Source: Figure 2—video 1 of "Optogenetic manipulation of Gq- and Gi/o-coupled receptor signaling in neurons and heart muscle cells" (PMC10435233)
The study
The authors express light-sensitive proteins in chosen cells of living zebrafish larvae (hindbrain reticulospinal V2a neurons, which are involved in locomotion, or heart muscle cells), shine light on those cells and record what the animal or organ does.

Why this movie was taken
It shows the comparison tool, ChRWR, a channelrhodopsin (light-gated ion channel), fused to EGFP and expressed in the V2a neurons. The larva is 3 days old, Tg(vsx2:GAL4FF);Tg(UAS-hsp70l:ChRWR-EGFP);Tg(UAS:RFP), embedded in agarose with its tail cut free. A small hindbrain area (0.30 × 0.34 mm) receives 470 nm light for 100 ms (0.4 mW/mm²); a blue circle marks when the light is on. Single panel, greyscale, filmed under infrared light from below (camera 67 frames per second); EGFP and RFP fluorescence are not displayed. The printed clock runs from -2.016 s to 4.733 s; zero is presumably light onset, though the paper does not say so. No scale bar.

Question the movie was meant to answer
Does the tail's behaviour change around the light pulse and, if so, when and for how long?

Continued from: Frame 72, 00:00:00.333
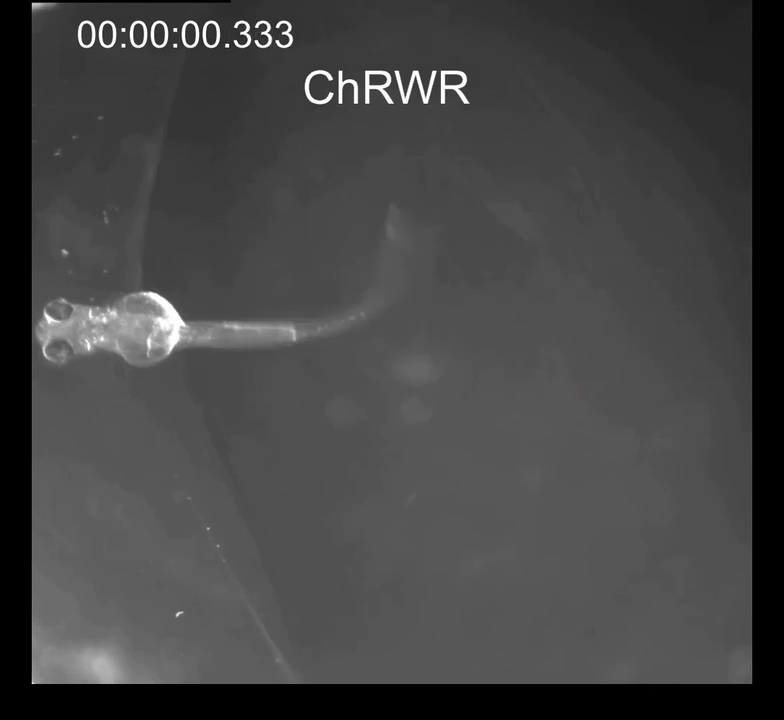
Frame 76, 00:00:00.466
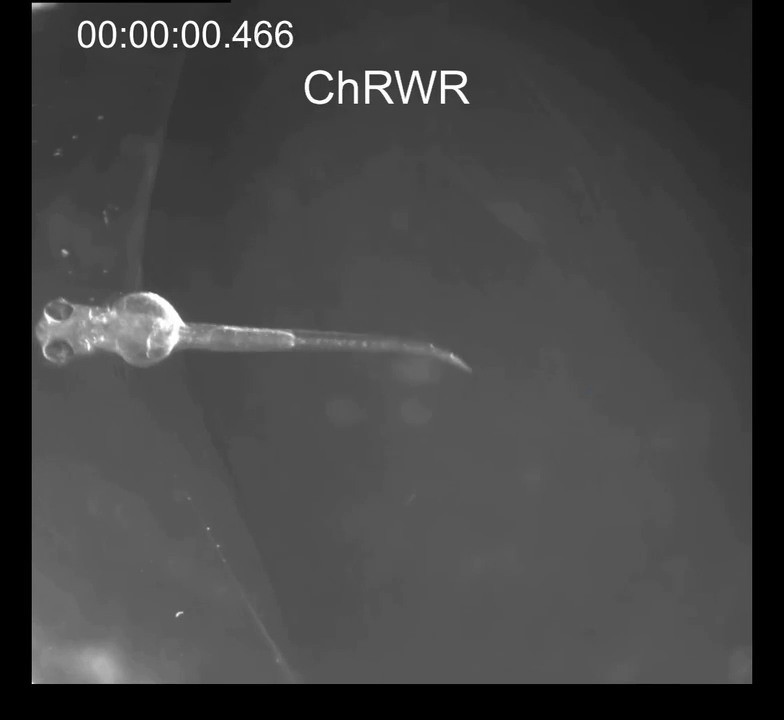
The swim bout ends here: the spinal circuits have probably stopped recruiting trunk muscle in alternation. The strong bend toward the second-bend side collapses by 0.366 s, leaving the tail nearly straight. It then drifts only one way, toward the first-bend side, in progressively smaller steps, with no return stroke and little smearing. Such a decelerating drift fits muscle relaxing while body elasticity, damped by water, restores the resting curve, though weak residual tone could contribute. By 0.466 s the tail again curves most sharply near its tip, much as before the pulse.

The large bend at 0.333 s was therefore the last seen, supporting the slowing suspected then. Vigorous movement lasted about 0.3 s, outlasting the 100 ms light by roughly 0.23-0.27 s. It stopped well after light-off, so the light probably triggered a bout whose end depended on fading V2a firing, spinal inhibition or both. Posture cannot separate these, and the bout could still resume.

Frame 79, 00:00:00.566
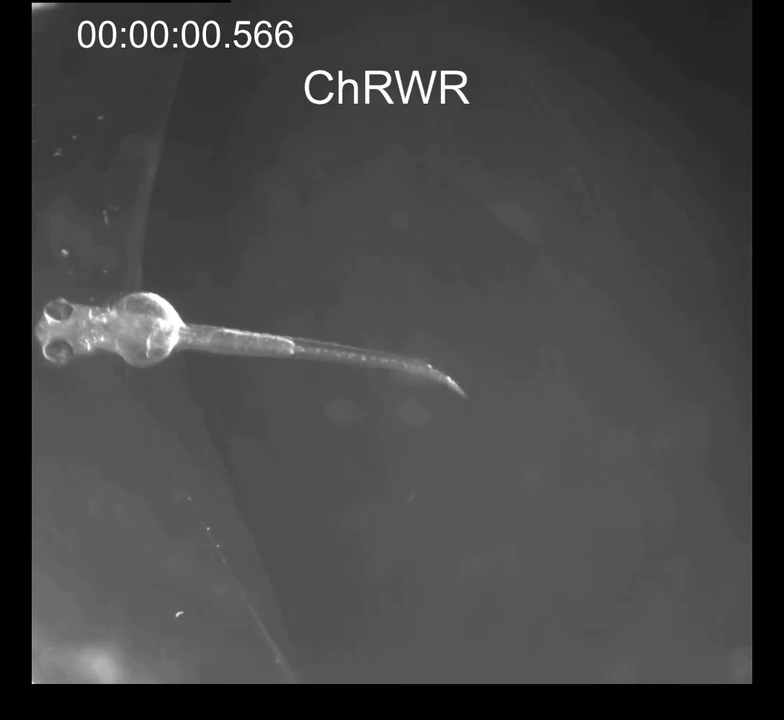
The locomotor circuit remains out of its swimming rhythm, and the trunk is probably relaxing passively. Over 0.1 s the free tail drifts only toward the first-bend side, in steps that shrink with each frame, without overshoot or return stroke. An elastic body slowed by water would settle this way once motor neurons stop driving the muscle in alternation. Weak tone fading on the second-bend side, or lingering on the other, could add to it.

Most of the shift comes from the trunk and mid-tail swinging off the body axis, while the curve near the tip largely keeps its shape. The return to rest was therefore not complete at 0.466 s, although the shape near the tip had already recovered.

No beat has followed the last large bend for about 0.23 s, many cycles at typical larval rates. This strengthens the case that the bout has ended. ChRWR has probably long since closed, though weak V2a firing below the level needed for swimming would go unseen.

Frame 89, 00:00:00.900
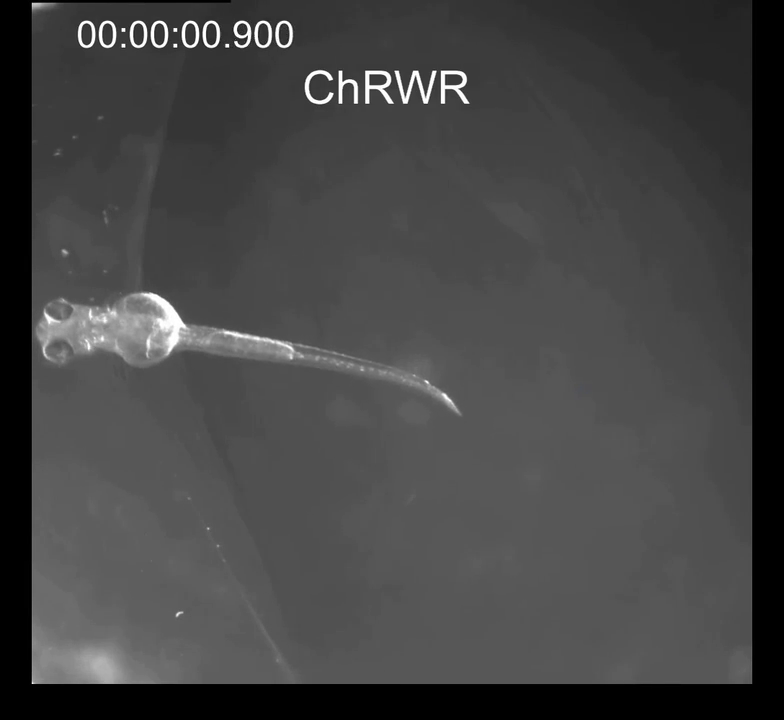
The locomotor circuit stays out of its swimming rhythm while the trunk and tail continue settling. Over 0.33 s the free tail creeps only toward the first-bend side, with nearly half of the shift in the first 0.1 s and no overshoot or return stroke. It is still creeping at the end, at about a third of its initial speed, and has closed only about a third of the gap that separated it from its posture before the pulse. The mid-tail and tip both take part, deepening the overall curve toward the resting side.

This creep continues more than half a second after the last large bend. Fast muscle twitches in larvae generally relax within tens of milliseconds, so relaxation of the final contraction is probably not the whole explanation. Slow recoil of viscoelastic tissue, or weak motor tone gradually fading on the second-bend side, could set this pace, and posture cannot separate them.

With about 0.57 s free of visible beats, the vigorous response remains a single bout of roughly 0.3 s. The slow settling is best counted separately from swimming when measuring how long the light's effect lasts.

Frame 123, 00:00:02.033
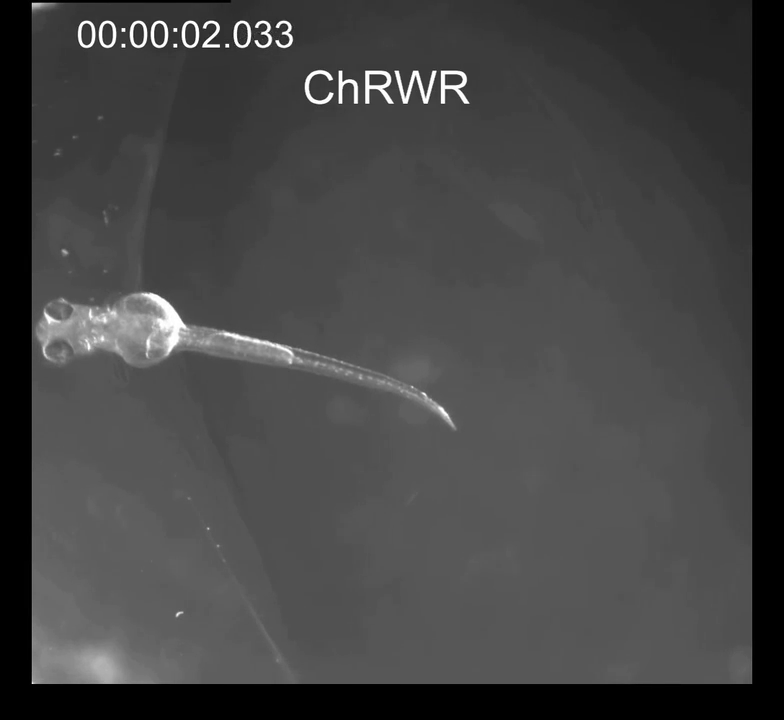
The locomotor circuit stays out of its swimming rhythm, while the trunk and tail continue a very slow return toward the resting curve. Over 1.13 s the free tail closes about half of the remaining gap to its posture before the pulse, with about 70% of that shift by 1.5 s. It is still creeping at 2.033 s, at about a quarter of its speed at 0.9 s.

The motion slows smoothly, without steps or reversals, which fits viscoelastic recoil of trunk tissue after the bout. Weak tone fading on the second-bend side could look the same. Single twitches would be expected to cause small jerks, and none is seen. ChRWR current is an unlikely direct cause this long after a 100 ms pulse.

No beat is seen for about 1.7 s after the last large bend, so the V2a neurons are probably back below the level needed to recruit swimming. The evidence still points to one brief bout after the pulse.

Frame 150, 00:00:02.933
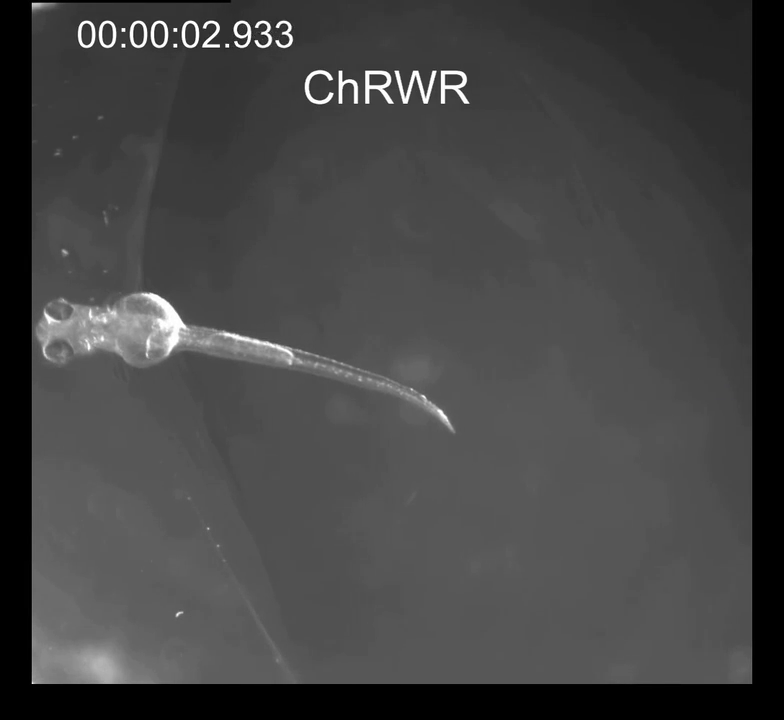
The locomotor circuit remains at rest, while the trunk and tail keep settling very slowly. Over 0.9 s without light, the free tail shows no beat, flick or jerk. It creeps slightly further toward the first-bend side, about three quarters of this by 2.5 s and the rest at a still slower pace. The rear tail remains offset from its posture before the pulse by about a sixth of the displacement it had at 0.466 s. Such a slow, smooth tail to the recovery fits viscoelastic tissue still relaxing after the bout, though a faint change in motor tone could look the same.

About 2.6 s have now passed since the last large bend without another. The V2a neurons are probably back below the level needed to recruit the spinal circuits, and nothing suggests that the 100 ms pulse left them in a lasting excited state strong enough to restart swimming. Subthreshold changes or sparse firing would still go unseen.

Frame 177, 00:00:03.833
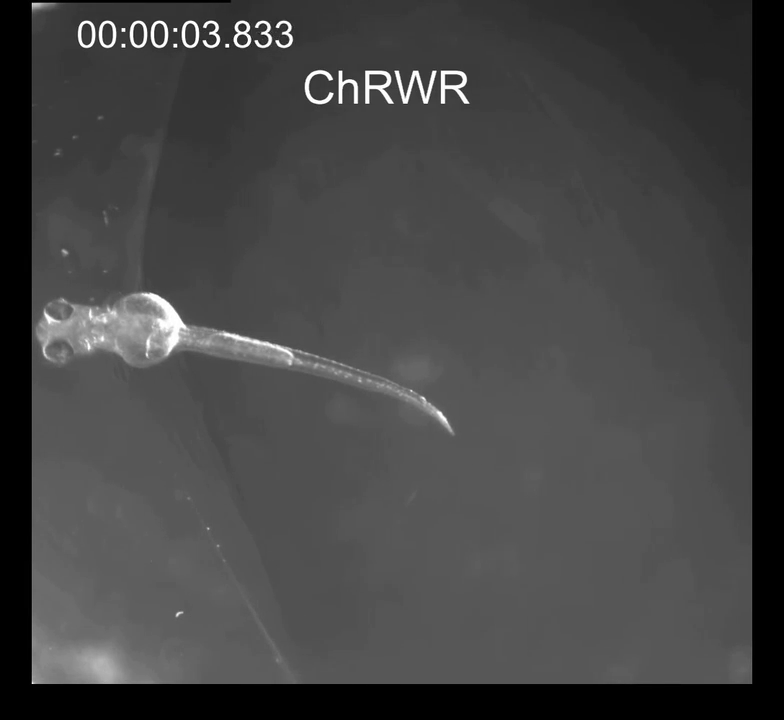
The locomotor circuit stays at rest and the trunk is still settling, now almost imperceptibly. Over 0.9 s without light, the free tail shows no beat, flick or jerk and keeps its curve toward the first-bend side. The rear tail creeps only a little further that way, slower than before but more than the tail wandered in the whole quiet period before the light. The mechanical recovery, whether from viscoelastic tissue or fading tone, is therefore levelling off while the tail is still slightly straighter than before the pulse.

About 3.5 s have now passed since the last large bend, longer than the 2 s of quiet recorded before the light. The only vigorous movement seen so far is thus the roughly 0.3 s bout locked to the pulse. This strengthens the case that ChRWR evoked it, and that the V2a drive needed for swimming was brief. One trial still cannot exclude coincidence or a visual contribution.

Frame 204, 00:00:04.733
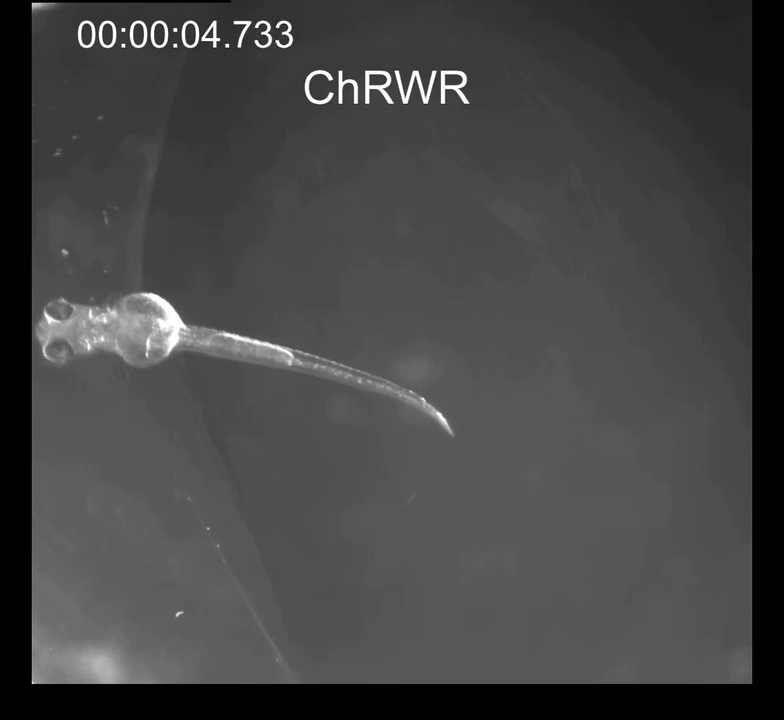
The locomotor circuit stays at rest through 4.733 s. Over this last 0.9 s without light, the free tail shows no beat or flick. A very slow creep toward the first-bend side continues, about half as fast as in the previous interval, so settling is nearly but not fully over. The tail has not regained its exact posture from before the pulse: about an eighth of the rear-tail displacement present at 0.466 s remains. The tissue may need longer to recover, or the bout may have slightly reset resting tone or the mechanical rest position.

About 4.4 s have passed since the last large bend without another. The tail's answer to the pulse is therefore one bout, starting between 33 and 66 ms after light onset and lasting roughly 0.3 s, followed by a slow, incomplete return to posture. This fits a brief ChRWR current that probably excited the V2a neurons enough to start the spinal rhythm, which then stopped without visible recurrence. Whether fading V2a firing or spinal inhibition ended the bout remains open, because posture does not report neuronal activity. Repeated trials and larvae lacking ChRWR given the same light would be needed to exclude coincidence or a visual response.

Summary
Reticulospinal V2a neurons carry locomotor commands from hindbrain to spinal cord, where, from other work, spinal circuits make left and right trunk muscle contract alternately. ChRWR should let light depolarize these neurons directly through cation current. For 2 s before the pulse, the larva held a still, slightly curved tail. Light came on at clock zero; the posture was unchanged at 33 ms, but by 66 ms the front of the free trunk was bending sharply. Curvature moved tailward by 0.100 s, and the tail swung across the body axis by 0.133 s, after the light marker had gone. S-shaped and recurring postures until 0.333 s indicate continued alternating spinal output, with bends that shrank late in the bout. By 0.366 s the last large bend had collapsed. The tail then drifted one way toward its resting curve, ever more slowly and without another beat. It never quite arrived: about an eighth of the rear-tail displacement present at 0.466 s remained at 4.733 s, and the tail was still quiet in the last frame at 5.000 s. Neuronal activity was never visible and is inferred from movement.

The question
Yes: the tail changes from stillness to vigorous, alternating bending shortly after the light comes on. Movement begins between 0.033 and 0.066 s and ends between 0.333 and 0.366 s, lasting about 0.3 s and outlasting the 100 ms pulse by roughly 0.23-0.27 s. The frames from -2.016 to 0.033 s show the quiet baseline, 0.066-0.333 s the bout, and 0.366-5.000 s slow settling and rest without another bout. The movie answers timing and duration clearly for this trial, within about 33 ms. It only partly supports ChRWR as the cause, because it is a single trial without a control. Other evidence helps. Light-flash startles average about 183 ms (PMC8599482). Non-expressing siblings in a companion study moved in only 4 of 48 trials within 8 s of a 100 ms, 470 nm hindbrain pulse (PMC10435232). In this paper's SpiRh1 and SpiRh1[S186F] movies, 1 s of hindbrain light at 520 or 405 nm left the tail still throughout the light, with vigorous movement starting only about 1.8 and 2.8 s after onset. Those wavelengths differ from the one used here, so coincidence or a visual response is unlikely but not excluded.

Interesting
1. Swimming outlasts the light by about a quarter of a second (confident), yet the bout is short beside the episodes of up to a few seconds described at 2-3 days (PMC7029186). Spinal circuits may sustain the rhythm briefly once started, or V2a cells may keep firing until their drive fades. Record V2a spikes and motor nerve output while varying pulse length, or silence V2a cells just after light-off.

2. The tail recovers its resting curve far more slowly than a typical fast muscle twitch relaxes, and incompletely (confident in the movement, unsure of its cause). After about 0.55 s the rear-tail return follows two phases with time constants near 0.3 and 1.3 s and levels off slightly short of the starting posture. A similar slow, incomplete return follows the bout in the SpiRh1[S186F] movie, so it is probably a general after-effect of tail movement rather than something particular to ChRWR. It could reflect viscoelastic tissue or slowly changing motor tone. Bend the tail passively in paralysed larvae and compare recovery; in intact larvae, record muscle activity during settling.

3. The first visible bend goes toward the side to which the tail already curved (fairly confident, though an earlier bend could fall between frames). This may be chance, uneven ChRWR expression or illumination, or a shared bias in motor tone. Repeat trials at a higher frame rate, score first-bend side against resting curve and expression, and illuminate each side separately.

